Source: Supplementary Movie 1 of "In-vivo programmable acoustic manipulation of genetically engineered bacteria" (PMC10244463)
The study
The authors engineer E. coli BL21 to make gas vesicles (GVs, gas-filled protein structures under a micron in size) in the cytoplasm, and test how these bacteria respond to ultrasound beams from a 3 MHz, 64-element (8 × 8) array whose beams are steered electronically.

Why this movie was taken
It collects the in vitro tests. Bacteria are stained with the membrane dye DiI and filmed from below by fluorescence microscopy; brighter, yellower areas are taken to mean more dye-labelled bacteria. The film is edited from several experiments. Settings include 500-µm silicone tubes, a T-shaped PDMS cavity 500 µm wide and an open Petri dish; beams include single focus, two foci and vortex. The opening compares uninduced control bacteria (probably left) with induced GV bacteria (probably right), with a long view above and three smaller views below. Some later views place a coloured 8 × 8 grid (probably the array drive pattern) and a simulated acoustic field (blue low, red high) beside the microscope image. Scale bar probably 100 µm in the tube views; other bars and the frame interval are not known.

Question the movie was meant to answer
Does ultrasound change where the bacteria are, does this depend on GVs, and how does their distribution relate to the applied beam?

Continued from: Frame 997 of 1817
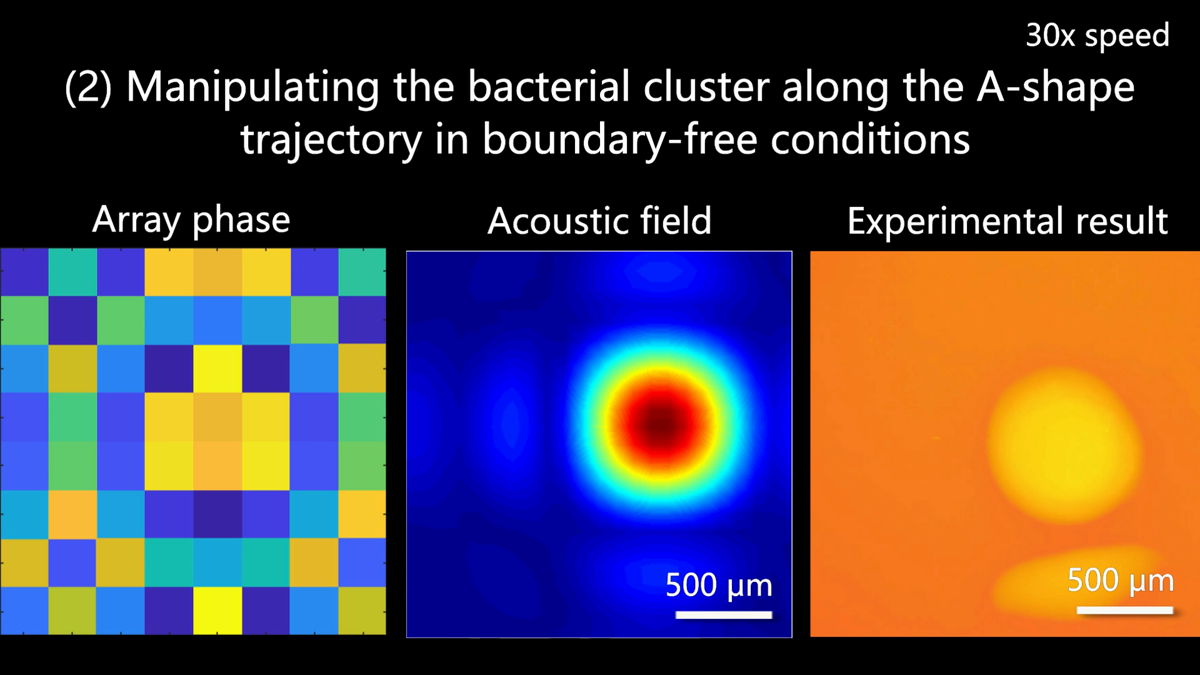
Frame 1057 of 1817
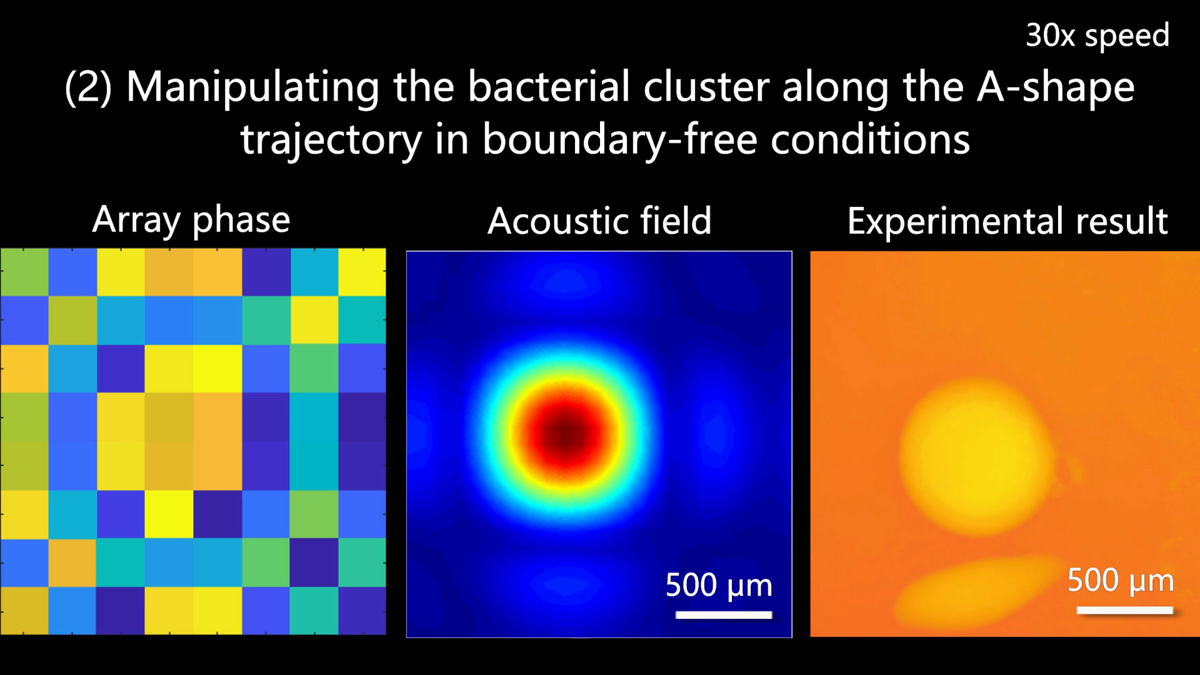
The GV bacteria are carried about 460 µm along what is probably the crossbar of the A, while the simulated focus moves about 500 µm. The DiI-labelled cluster stays rounded and roughly 800–830 µm wide. The small sideways shortfall is the same tenth or so seen on both legs, so gas-filled cells probably re-centre almost as fast as the beam steps, and any drag-imposed lag is too small to see.

The trap now leaks slightly. The cluster's trailing flank first draws out into a point, which lengthens to a tongue and then stands off as a curled wisp of cells still almost touching the margin. This order points to cells shed from the cluster rather than stragglers being swept in, and shedding is expected where the inward force weakens at the edge. The curl suggests that local flow drags on these marginal cells.

The second patch keeps pace about 700 µm below, strengthening the moving secondary trap. Its tilted outline, with a thin end trailing, does not match the level simulated lobe, so flow or an uneven real field probably shapes it too.

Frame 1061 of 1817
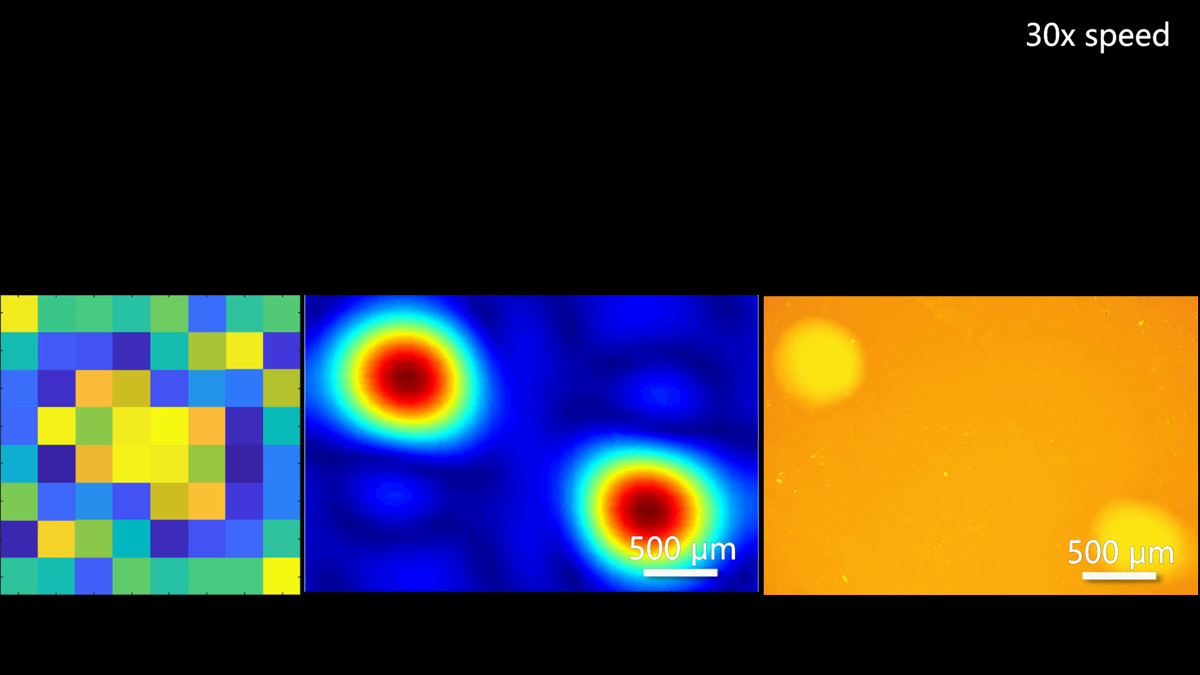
The GV bacteria now occupy two separate clusters while the simulated field has two pressure peaks. This is a cut to a new test, so nobody has seen one cluster split, and the fate of the wisp and second patch is unknown. The matching number suggests that each peak gathers its own cells, as expected if radiation force on gas-filled cells depends on local pressure. Flow driven separately by each focus could also produce two groups.

The DiI-labelled clusters are each roughly 600 µm wide, though the scale label partly hides one, so the two traps probably hold similar loads. They lie along nearly the same diagonal as the peaks but about 2.5 mm apart rather than 1.9 mm. A panel scale difference, or cells lagging foci that have already moved inward, could explain this.

Neither weak side lobe holds an obvious patch, again suggesting that a lobe alone is insufficient. Small clumps and diffuse glow remain between the clusters, so capture is incomplete.

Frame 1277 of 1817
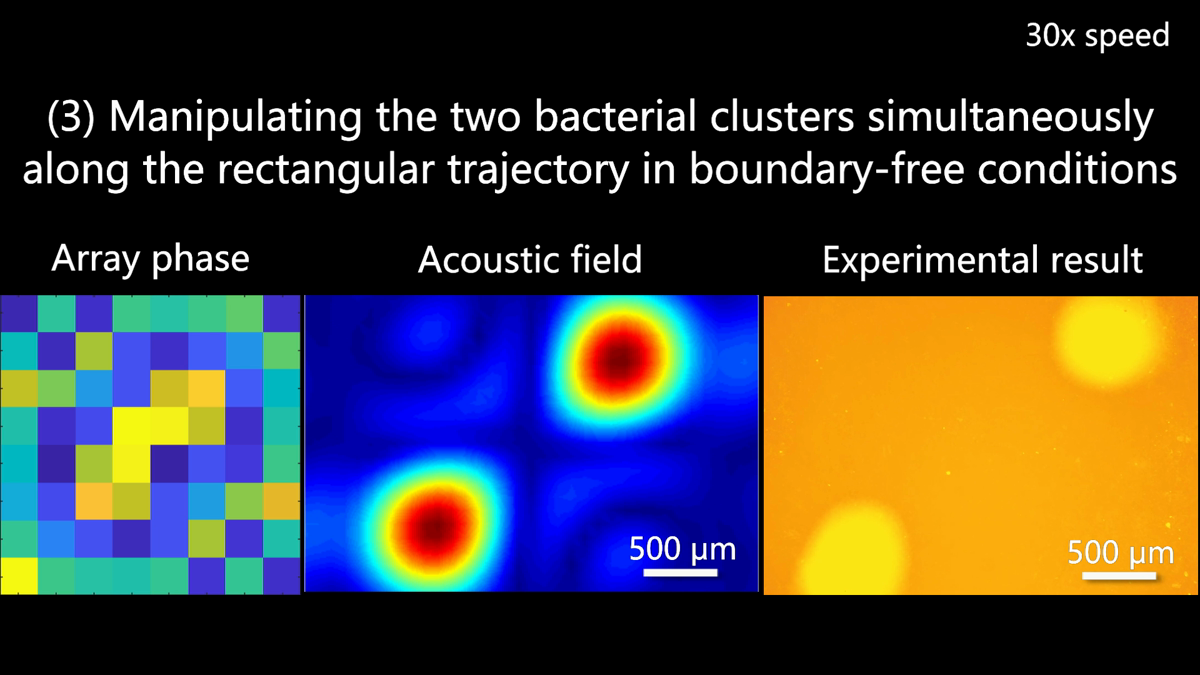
The two clusters of GV bacteria are steered at the same time in opposite directions, one along the top of the rectangle and one along its base, so a uniform flow cannot be carrying both. A swirl could, but straight paths tracking the peaks favour two local traps. They pass about 1.3 mm apart without merging, although the simulated foci are briefly joined by a weak pressure bridge. Radiation force probably keeps returning each cell to its nearer peak; streaming around each focus remains possible.

Around the closest pass a faint wisp of cells gathers between the clusters, probably collected by the bridge or shed from a margin. It lingers and lengthens as they separate, then is swept away from both, covering about 1 mm within some eight frames of film and leaving the field near the corner the upper cluster started from. Cells move this fast once the bridge fades probably because they are carried by flow or drawn to a side lobe; neither large cluster recaptures them.

The upper cluster widens from about 540 to 700 µm, probably by collecting neighbours. The lower one becomes oblong, but the field edge cuts off part of it, so its true shape and growth are uncertain.

The clusters travel about 2.0 mm while the peaks move 1.4–1.5 mm, so the earlier spacing mismatch was mostly panel scale, not lag.

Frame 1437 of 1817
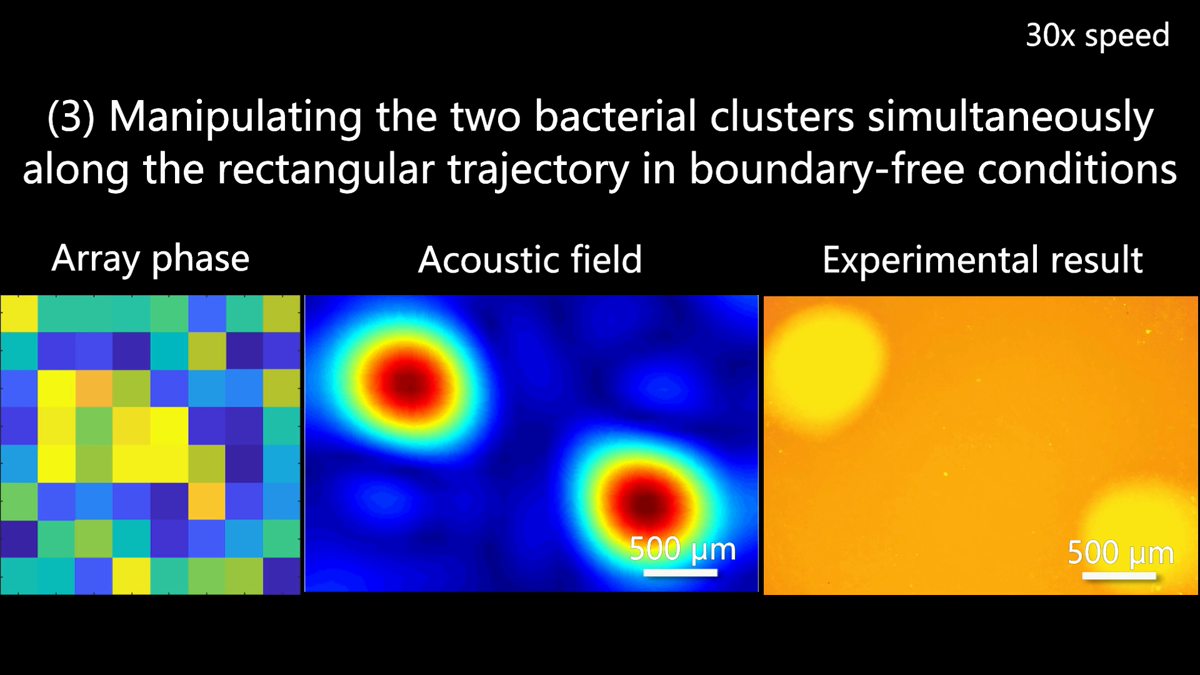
The two clusters of GV bacteria turn their corners and run along the rectangle's opposite short sides, one up and one down, so each takes roughly the other's starting corner. They travel about 1.2–1.3 mm while the simulated peaks move about 1 mm, consistent with the panel-scale mismatch. Both circulate in the same sense, as one swirl could produce, but tracking straight sides and corners with the peaks still favours two local traps.

The cells stay about 2 mm apart as they pass, and no wisp appears despite a brief pressure lobe between the foci. That lobe probably had too few nearby cells, or too little time, to collect a patch.

The descending cluster widens from about 700 to 800 µm, probably by recruitment. The ascending one measures about 800–830 µm as soon as it is wholly in view and then hardly grows; its apparent widening is mostly the cluster clearing the field edge that had hidden part of it. Its tilted outline does not follow the final focal shape, suggesting flow, an uneven real field or slow repacking.

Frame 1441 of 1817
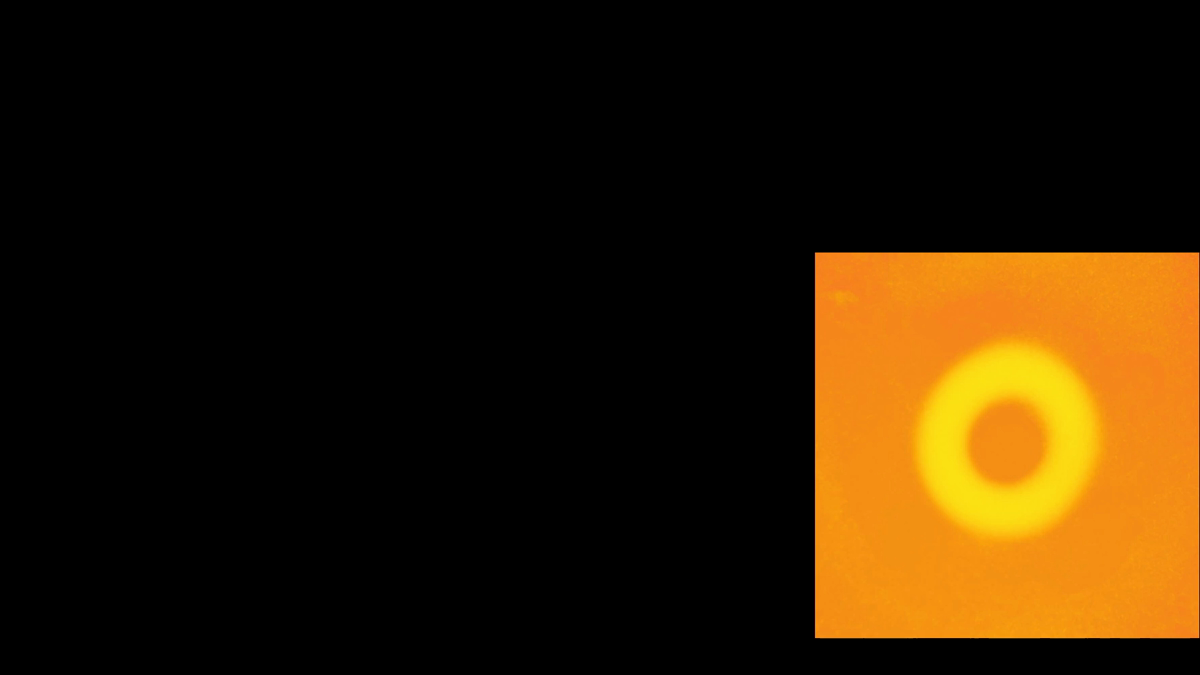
The GV bacteria are now arranged as a closed ring around a central gap with few gathered cells. This is a cut to another test, so the two clusters did not merge into it, and how the ring formed is not shown. No beam is displayed yet, but a vortex beam is the likely cause: its phase winds around the axis, so pressure cancels at the centre and peaks in a surrounding ring. Gas-filled cells drawn toward high pressure should collect on that ring and avoid the core, where ordinary stiff particles are often trapped.

The DiI-labelled band is nearly even in width, and its outer diameter is a little over twice that of the gap, so loading is probably similar all round. The gap is about as bright as the suspension outside, so it may still hold dispersed cells. A vortex can also spin fluid and cells, but a smooth ring would hide rotation, and swirling flow could help shape it. Without a scale bar, its size is unknown.

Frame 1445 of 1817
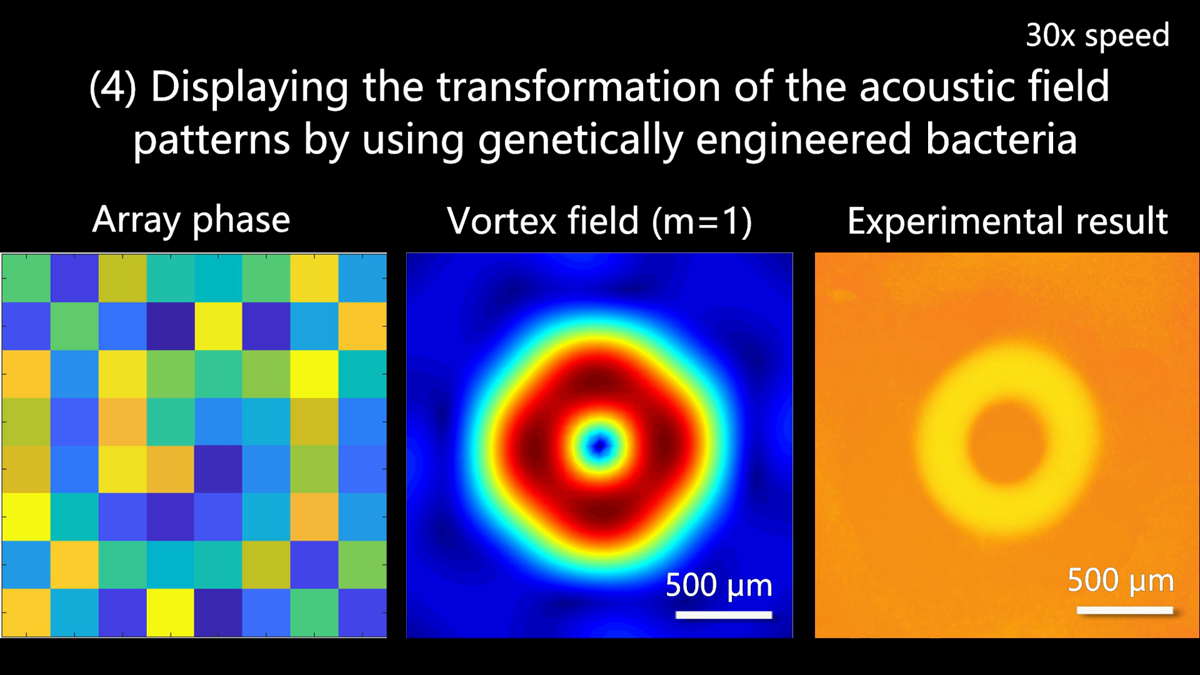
The GV bacteria hold the same ring while the film reveals its driver: a vortex with m = 1, whose phase winds once around the axis and cancels pressure at the centre. This supports the beam identity I guessed earlier.

The DiI-labelled ring is about 1 mm across with a gap of roughly 430–450 µm. The middle of its band traces a circle about 700–720 µm wide, close to the simulated crest at about 660 µm, and the centres nearly coincide. The cell band is narrower than the pressure ring on both sides, as expected if radiation force packs gas-filled cells toward the crest from inside and outside.

The cells do not gather visibly at the four slightly stronger spots in the simulation. Those differences may be too weak to pull cells along the ring, or vortex-driven circulation may smooth them out; signal saturation could also hide uneven packing. No rotation is visible, and streaming remains possible.

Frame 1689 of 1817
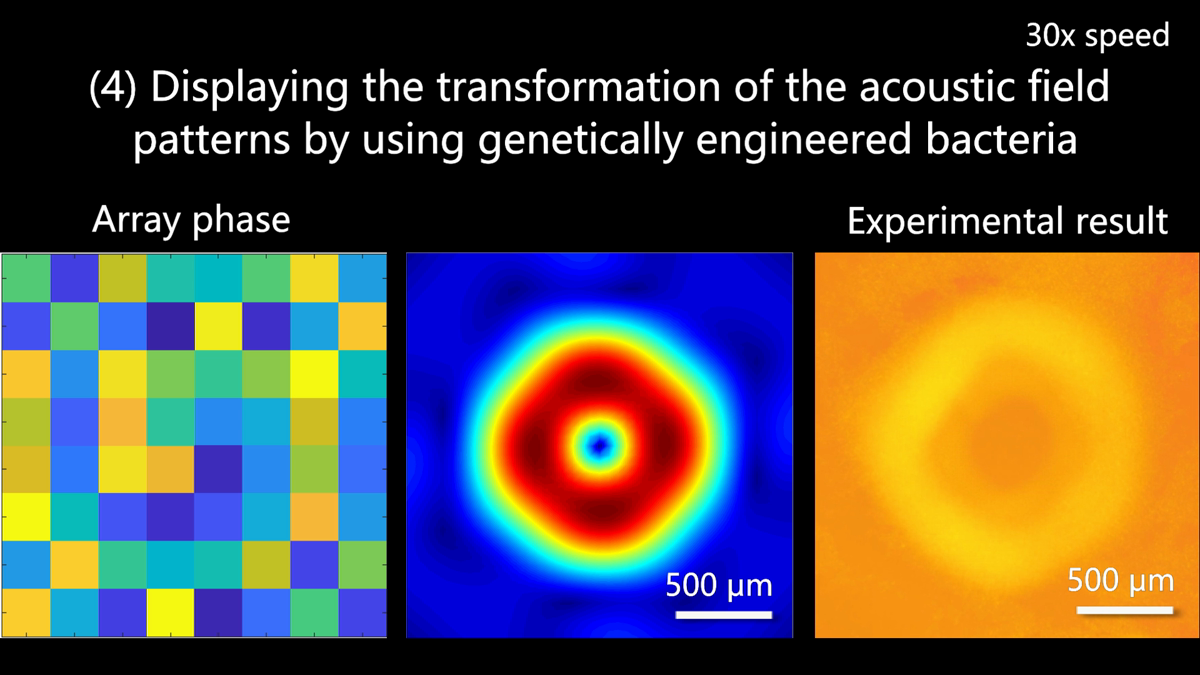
The GV bacteria rearrange each time the vortex changes, so their pattern is set by the field rather than fixed by adhesion. As m rises from 1 to 2, the pressure null widens and the DiI-labelled ring expands from about 1 to 1.4 mm across while dimming, as expected if similar numbers of cells spread round a longer circumference; a haze inside it clears last, probably stragglers moving outward. Brighter sectors now keep changing place round this ring, unlike at m = 1, which fits cells circulating with the vortex, although the direction cannot be resolved.

At m = 3 the ring breaks into arcs about 1.5 mm across that never settle. Cells persist at the upper left, while arcs at the other corners brighten, stretch, fuse and fade within a few frames of film. A small clump crosses the dark core and joins the lower-left arc, moving over 300 µm in four frames. The arcs do not line up clearly with the simulated maxima, so swirling flow, uneven loading or a distorted real field probably keeps redistributing them. The ring closes again at m = 2, showing that the change is reversible.

The field has now returned to m = 1. The faint inner ring within the wider one closely resembles a video cross-fade between old and new states, so its inward migration cannot be read from this view. The continued response suggests many vesicles still hold gas.

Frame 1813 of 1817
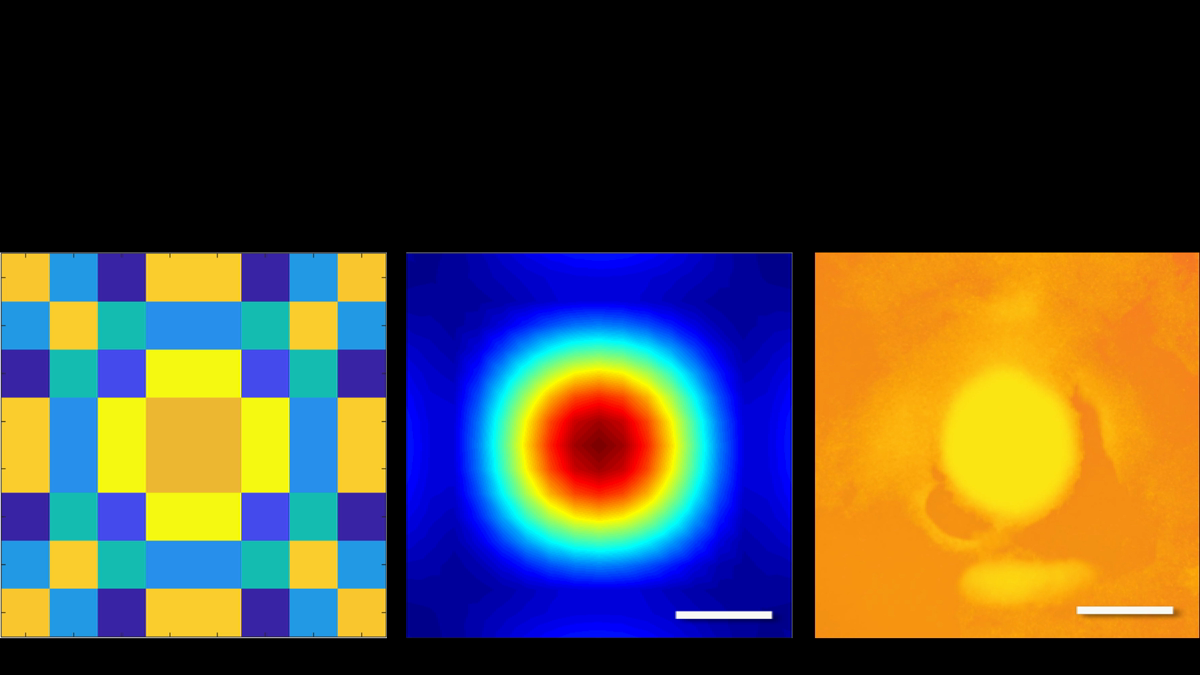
The GV bacteria complete the cycle. They return to the m = 1 ring, about 1 mm across with a 440 µm gap, then fill its centre when the beam becomes a single focus. Replacing the pressure null with a peak reverses the inward-facing gradient, so gas-filled cells once pushed out of the core should now be drawn in. The ring becomes a dense disc, about 650 by 740 µm, that then widens to roughly 720 by 825 µm, probably by recruitment.

A secondary patch about 1 mm below the ring's centre moves in to about 720 µm as the focus forms, and a fainter one lies at a similar distance above. Their pairing favours weak side traps with unequal loading, though the simulation shows no clear lobes at that distance. Late curls of cells and depleted gaps beside the disc suggest local flow or incomplete capture, so streaming may shape the margin.

The remaking of ring and disc shows that neither is fixed by adhesion, and that many vesicles probably still hold gas.

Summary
E. coli carrying gas vesicles behave as gas-containing, compressible particles. Radiation force probably pulls them toward high pressure against viscous drag, while control clumps behave like ordinary stiff cells.

In tubes, GV cells went from dispersed (frame 93) to a dense central ellipse within 30 s on the film's labels (by frame 269), as the suspension beside it thinned. Control clumps moved into two flanking bands. In the T channel, a GV cluster followed the focus round a corner and back (frames 325–621, 30× speed). In open fluid, one cluster traced the legs and part of the crossbar of an A (625–1057), and two clusters moved together round part of a rectangle (1061–1437). Under vortex beams, cells formed a steady ring at m = 1, a wider ring with shifting bright sectors at m = 2, and restless, changing arcs at m = 3, then closed again and filled into a disc under a single focus (1441–1813).

Clusters grew over minutes, in the A mostly during the first climb, probably by recruitment. Sustained responses suggest that many vesicles stayed gas-filled.

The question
Ultrasound very probably changes where the bacteria are: both populations redistribute in the tube test (frames 93–269), though no beam-off comparison is seen. Dependence on GVs is answered partly. Only induced cells gather centrally, but induction may alter other properties, no collapsed-vesicle control appears, and controls appear only in the tube test. In other work, GV-bearing E. coli moved to pressure antinodes while cells with collapsed vesicles did not respond (PMC9946353).

The relation to the beam is answered clearly in outline. GV cells follow a moving focus (325–1057) and two foci (1061–1437), and switch between ring and disc with the field (1445–1813). Panel scale and timing differ, so lag behind the beam cannot be measured. Secondary patches and the m = 3 arcs depart from the simulations. Streaming is not separated from radiation force, and some cells do seem to be carried: a wisp swept out between the two clusters (1241–1249) and a clump crossing the vortex core (1593–1601).

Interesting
Diffuse DiI signal persists around every cluster (frames 997, 1437). Some cells may hold few or no vesicles, though depth, free dye and local capture range could also explain it. Low confidence. Sort captured and uncaptured cells and count vesicles by electron microscopy.

Marginal cells leave clusters as coherent strands: a flank draws out into a curled wisp (1037–1057), and curls and sharp-edged gaps border the final disc (1813). Packed cells may cohere, through adhesion or acoustic attraction between gas-filled neighbours, so the margin tears rather than disperses. Streaming could also shape it. Low to moderate confidence. Switch the beam off and time the dispersal: adhesion should outlast the sound. Tracer beads would map flow.

Control clumps form sharp bands, whereas the diffuse control signal only dims, in the middle before the ends (93–269). Radiation force grows with particle volume, so clumping may decide how strongly ordinary cells move, with dispersed cells perhaps pushed out weakly; bleaching could also dim them. Moderate confidence for clumps, low for dispersed cells. Compare dispersed and deliberately aggregated controls, and induced cells matched for clump size.

